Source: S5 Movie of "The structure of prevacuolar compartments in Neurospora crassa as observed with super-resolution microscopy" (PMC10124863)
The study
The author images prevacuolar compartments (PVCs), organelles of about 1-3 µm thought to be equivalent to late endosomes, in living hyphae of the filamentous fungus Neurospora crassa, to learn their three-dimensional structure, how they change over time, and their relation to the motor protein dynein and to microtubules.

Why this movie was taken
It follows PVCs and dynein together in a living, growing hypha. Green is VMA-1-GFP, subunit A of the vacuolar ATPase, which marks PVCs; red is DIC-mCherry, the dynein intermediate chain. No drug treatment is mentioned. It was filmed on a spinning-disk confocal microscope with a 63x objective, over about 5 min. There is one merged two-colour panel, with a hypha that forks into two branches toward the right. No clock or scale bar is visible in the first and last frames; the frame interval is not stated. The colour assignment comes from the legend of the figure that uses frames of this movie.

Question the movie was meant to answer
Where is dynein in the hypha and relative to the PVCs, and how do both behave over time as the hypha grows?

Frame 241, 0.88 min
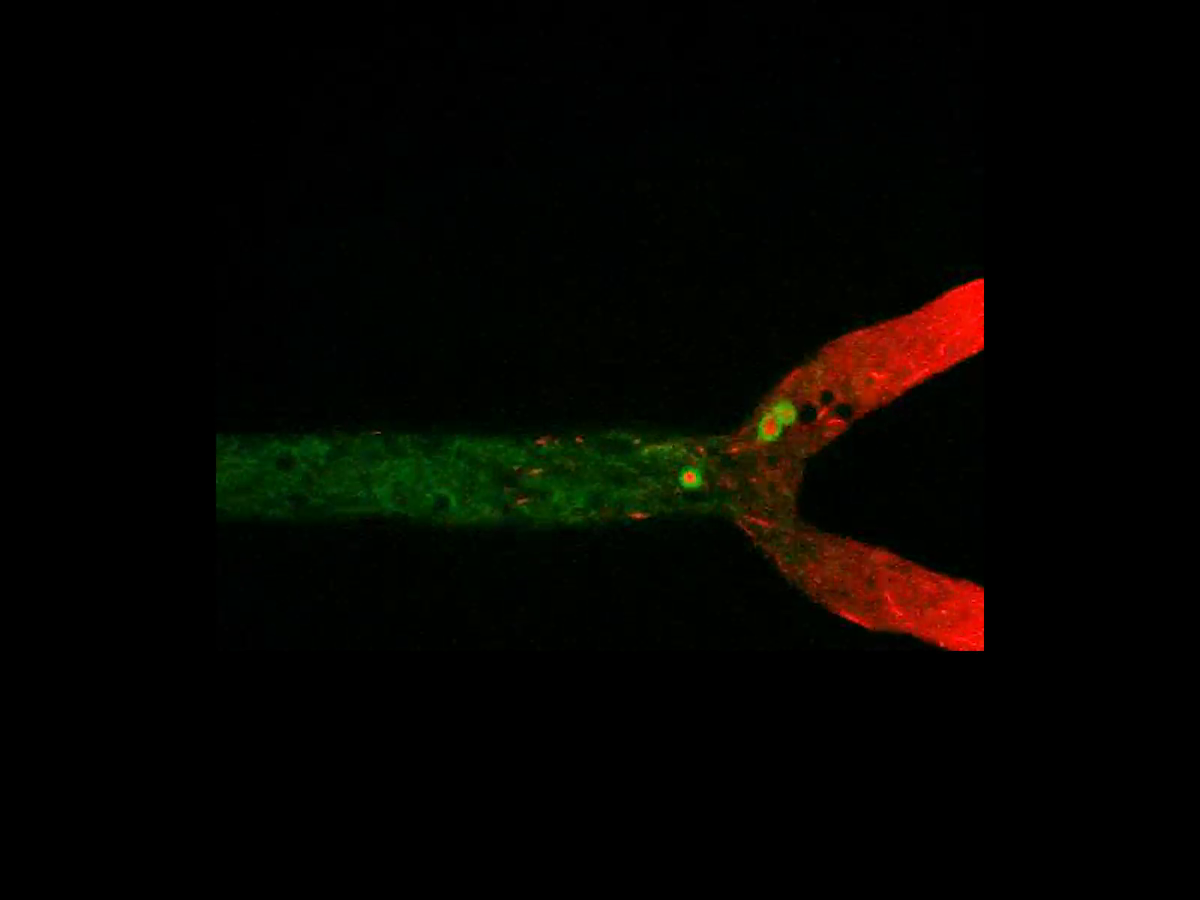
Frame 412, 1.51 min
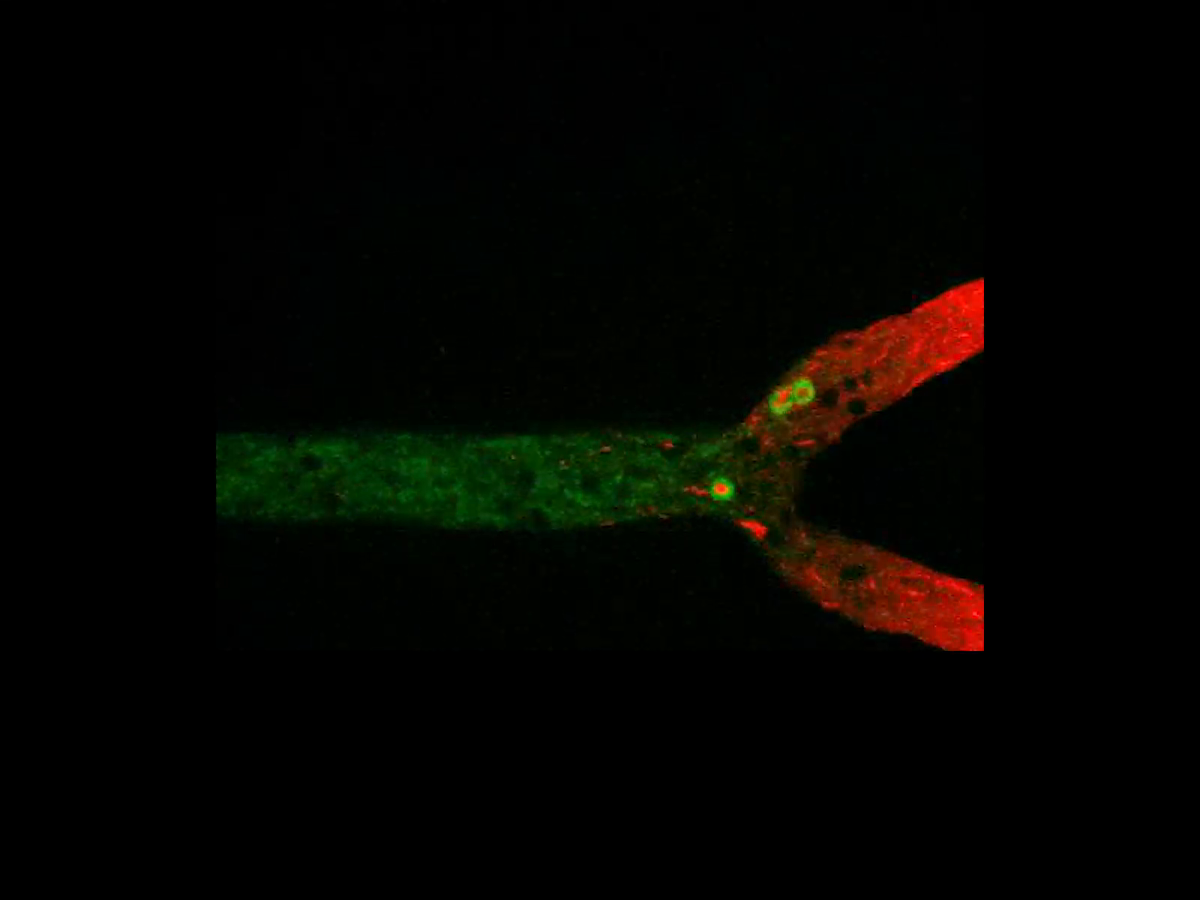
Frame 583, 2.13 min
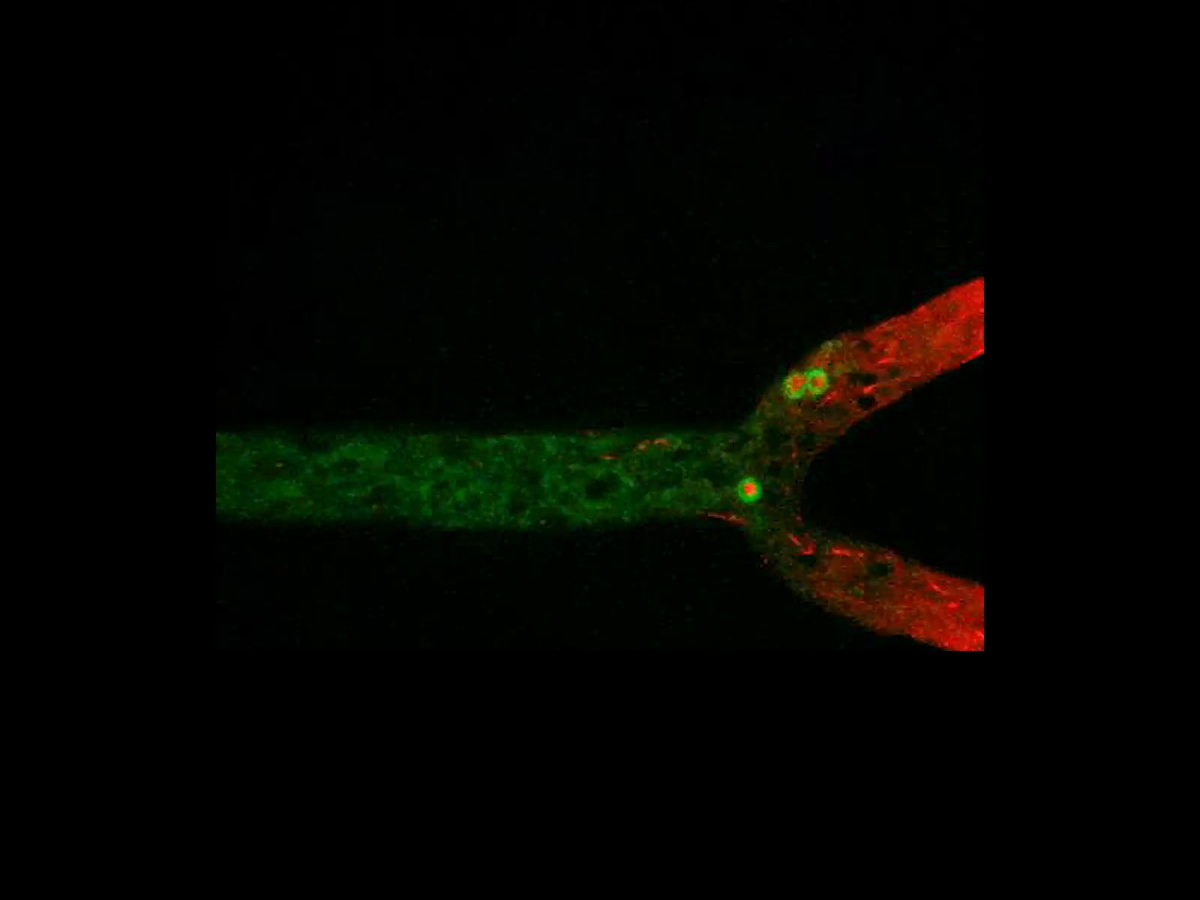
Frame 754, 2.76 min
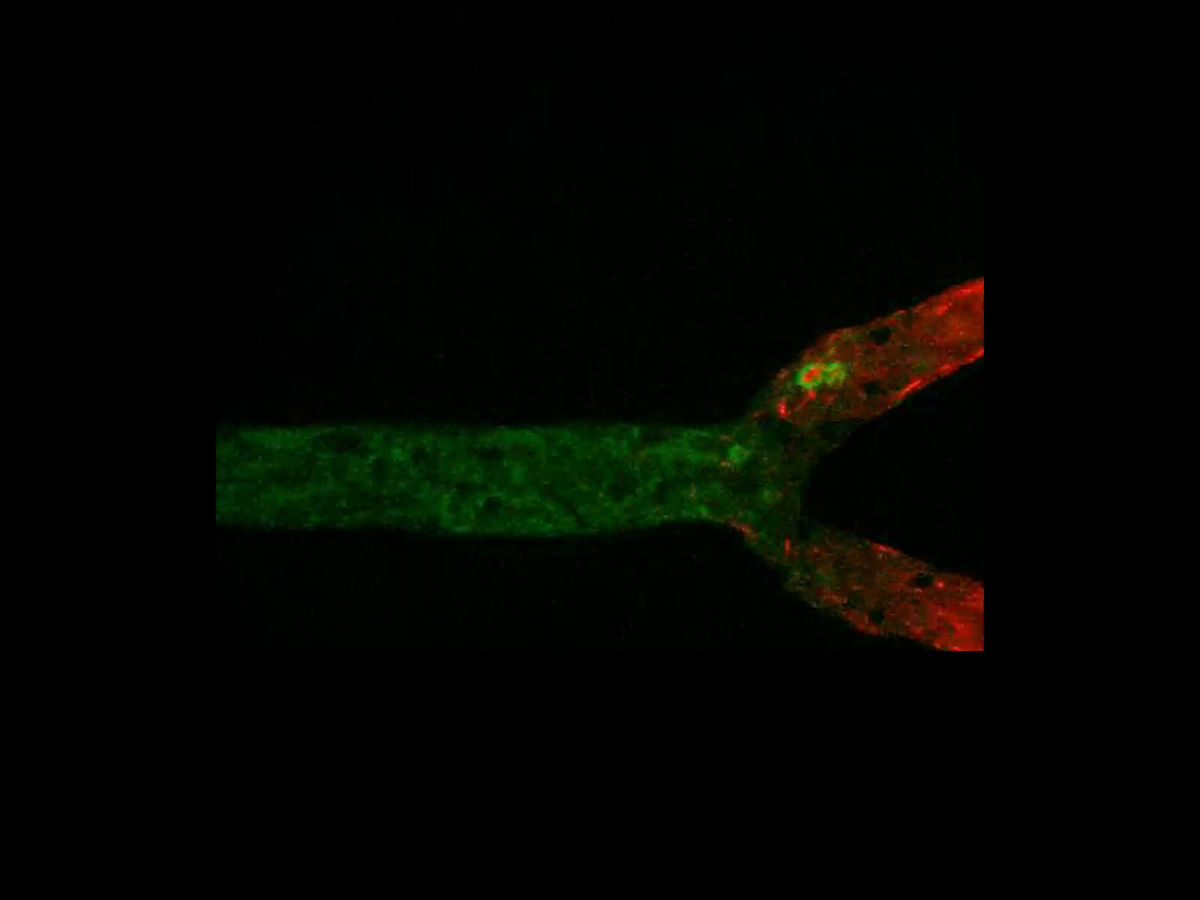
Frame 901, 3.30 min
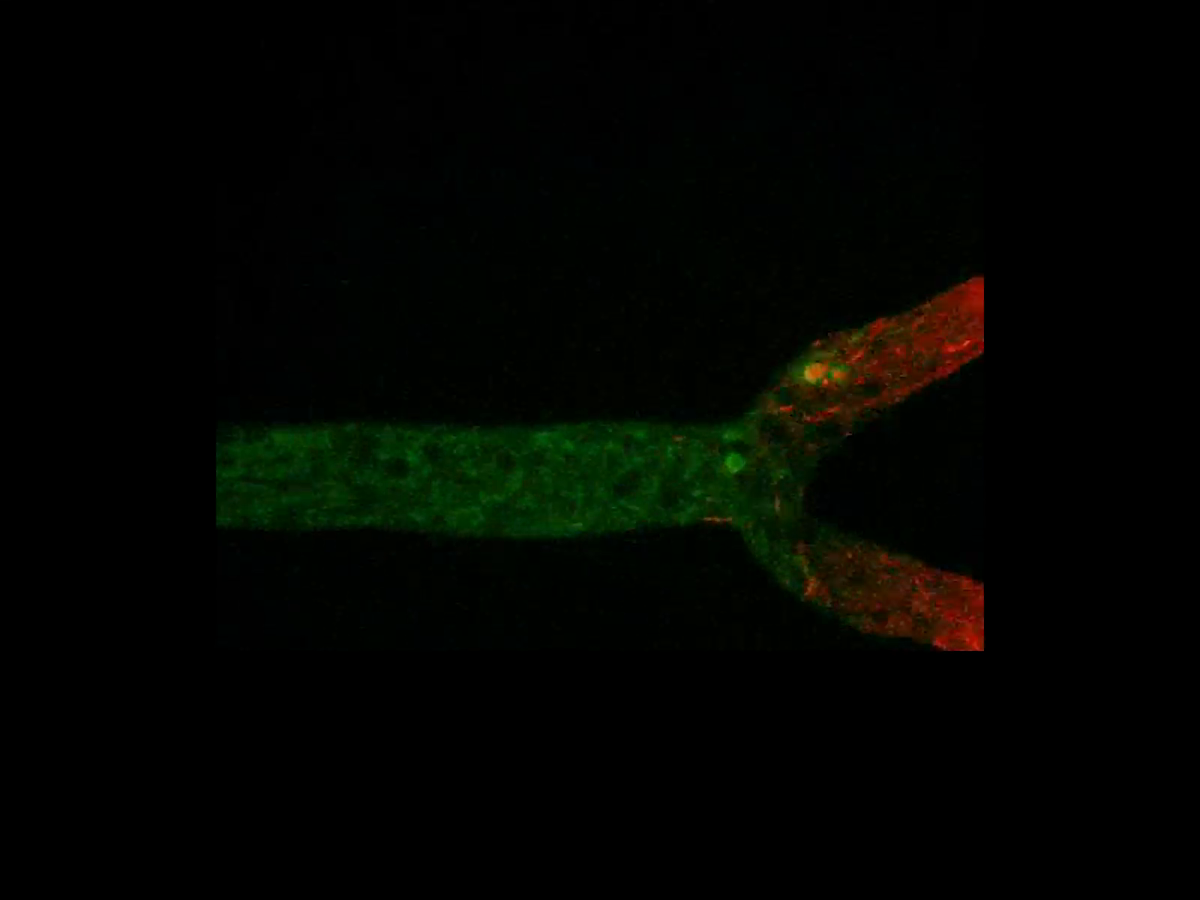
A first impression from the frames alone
The joined PVC pair rotates progressively in one direction, past the axis of its branch. The notes record only a slight pivot late in the movie. In the contact sheets the pair first turns with the bend into the branch, so that by about 0.7-1.3 min the leading lobe lies toward the outer wall, roughly 45 degrees from the trunk axis. It then turns steadily the other way: nearly parallel to the trunk axis by about 2.7-3.7 min, and with the leading lobe tilted about 20-25 degrees toward the inner wall by 4.6-5.0 min. That is a net turn of roughly 70 degrees by eye, and the pair ends clearly oblique to its branch. Simple channel flow, slower at the outer wall than mid-channel, should turn a body there in the opposite sense. Following the curved path explains only part of the turn. A local torque is therefore possible, for example from motors or microtubules touching one lobe or a tether to the cortex. A turn in depth could also change the projected angle.

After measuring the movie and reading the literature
Joined endosome pair turns past its branch's axis
In one fungal hypha, two joined late-endosome-like bodies carried into a side branch turn by about 70 degrees and end up oblique to the branch; the cause could not be settled from this movie, because flow beside the pair could not be measured on its outer side.

A hypha of Neurospora forks, and two joined prevacuolar compartments (PVCs) are carried into the upper branch. The first reader saw the pair turn past the branch axis and proposed a local torque.

The turn is real, in one pair in one movie. The line through the two lobes rises from +17 to +50 degrees to the trunk as the pair rounds the corner, then falls to -22 degrees at frame 1246: 72 degrees clockwise against frame noise of 1.4 degrees. Imposed rotations are recovered and the branch itself does not rotate. The pair starts parallel to the nearby outer wall and ends about 45 degrees oblique; the bend covers about 28 degrees. The turn is not steady: it is nearly flat at frames 703-1063 and reverses by about 7 degrees at the end. The leading lobe defocuses around 760-880, so some depth turn is present.

The cause was not settled. The needed test is the flow on both sides of the pair. In all four epochs of the turn no usable track lay on its outer side, and the fit from the remaining tracks predicts about zero for frames 316-703, when the pair turned 43 degrees; later epochs are compatible with the measured turn but also with none. Before frame 316 the fit is clockwise while the pair turned the other way. In a finer fit the sign agrees in 6 of 10 windows during the turn and 0 of 3 outside it. Correlation with speed, pairs of bodies over the branch, and the mirror test in the other branch gave no clear support.

Two observations still weaken the case for a special torque. The pair begins almost mid-channel rather than against the outer wall. And one triangle of three unlabelled bodies just ahead also rotates clockwise, by -18 degrees while the pair turned -24; yet most of its rotation came earlier, when the pair was not turning clockwise. A large dark body abuts the leading lobe until about frame 500, so contact is possible too.

An elongated PVC in S4 stays within a median of 5 degrees of its hypha, without a fork or joined pair. S6 and S7 are single stacks. The paper mentions bulk-flow movement only; Fig 4 shows part of the turn without comment, and both supplements are silent. The nearest paper opened concerns nuclei at oomycete forks.

Verdict: a real single event of undecided cause; passive turning is the leading guess at 45%, and a tether or motor is possible but unshown. Fast z-stacks with labelled microtubules and dense flow markers would decide.

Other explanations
1. Local active torque or tether (motors, microtubules, cortex), about 20%. For: 45 deg excess over the wall tangent; measured flow does not reproduce frames 316-703. Against: nothing in S5 shows attachment; the paper saw no microtubules attached to PVCs but could not rule it out. Not testable here: no tubulin label or drug.
2. Steric contact or crowding, about 17%. A large dark body abuts the leading lobe until about frame 500, covering the fastest part of the turn. Contact is seen in projection; force is not.
3. Depth turn or change of optical section as a main cause, about 13%. For: defocus at 760-880, focus jumps, spacing rising from 20 to 27 px. Against: spacing never collapses; the 1063-1246 turn has both lobes mostly in focus. Not testable without z-stacks.
4. Reshaping of the pair, about 5%. The two lobes keep their identity; lumen angles differ by up to 14 deg.
5. Segmentation or stage rotation: not supported.

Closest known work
PMC6775453 (opened, passages), nearest: nuclei in oomycete hyphae are carried passively or move actively at branch points; some tumble when active nuclei reverse (1.5% of 70). Same: organelle reorienting in flow in branched hyphae, passive versus active. Differs: nuclei, oomycete, tumbling tied to reversal. Left as new: a measured angle trace of one joined PVC pair at a Neurospora fork.
PMC10124863 (opened, source): bulk-flow transport of PVCs; no orientation.
PMC2694278 (opened, passages): perspective on cytoplasmic streaming and septal plugging in Neurospora; nothing on organelle rotation in the passages returned.
PMC3908945 (not opened; abstract opening only): lysosome transport versus diameter.
Turning of elongated bodies in shear is general knowledge. Six searches found no report of PVC rotation; not exhaustive.

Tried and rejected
Segmentation bias and branch rotation (not supported). Crotch-position drift check failed (constant output), not used. Pure foreshortening (unlikely). Patch-correlation flow around the pair: erratic, discarded. Mirror test in the lower branch: 10 pairs, median +2.7, IQR -4.9 to +7.3 deg/100 frames, uninformative. Rotation versus speed: 1 of 3 binnings. Late dark bodies too indistinct to track. Track-resampled flow prediction with synthetic control: no tracks on the outer side, does not reproduce frames 316-703; its last epoch (3 tracks) is unusable. My first version called passive flow sufficient; a check does not support that, so it is withdrawn.

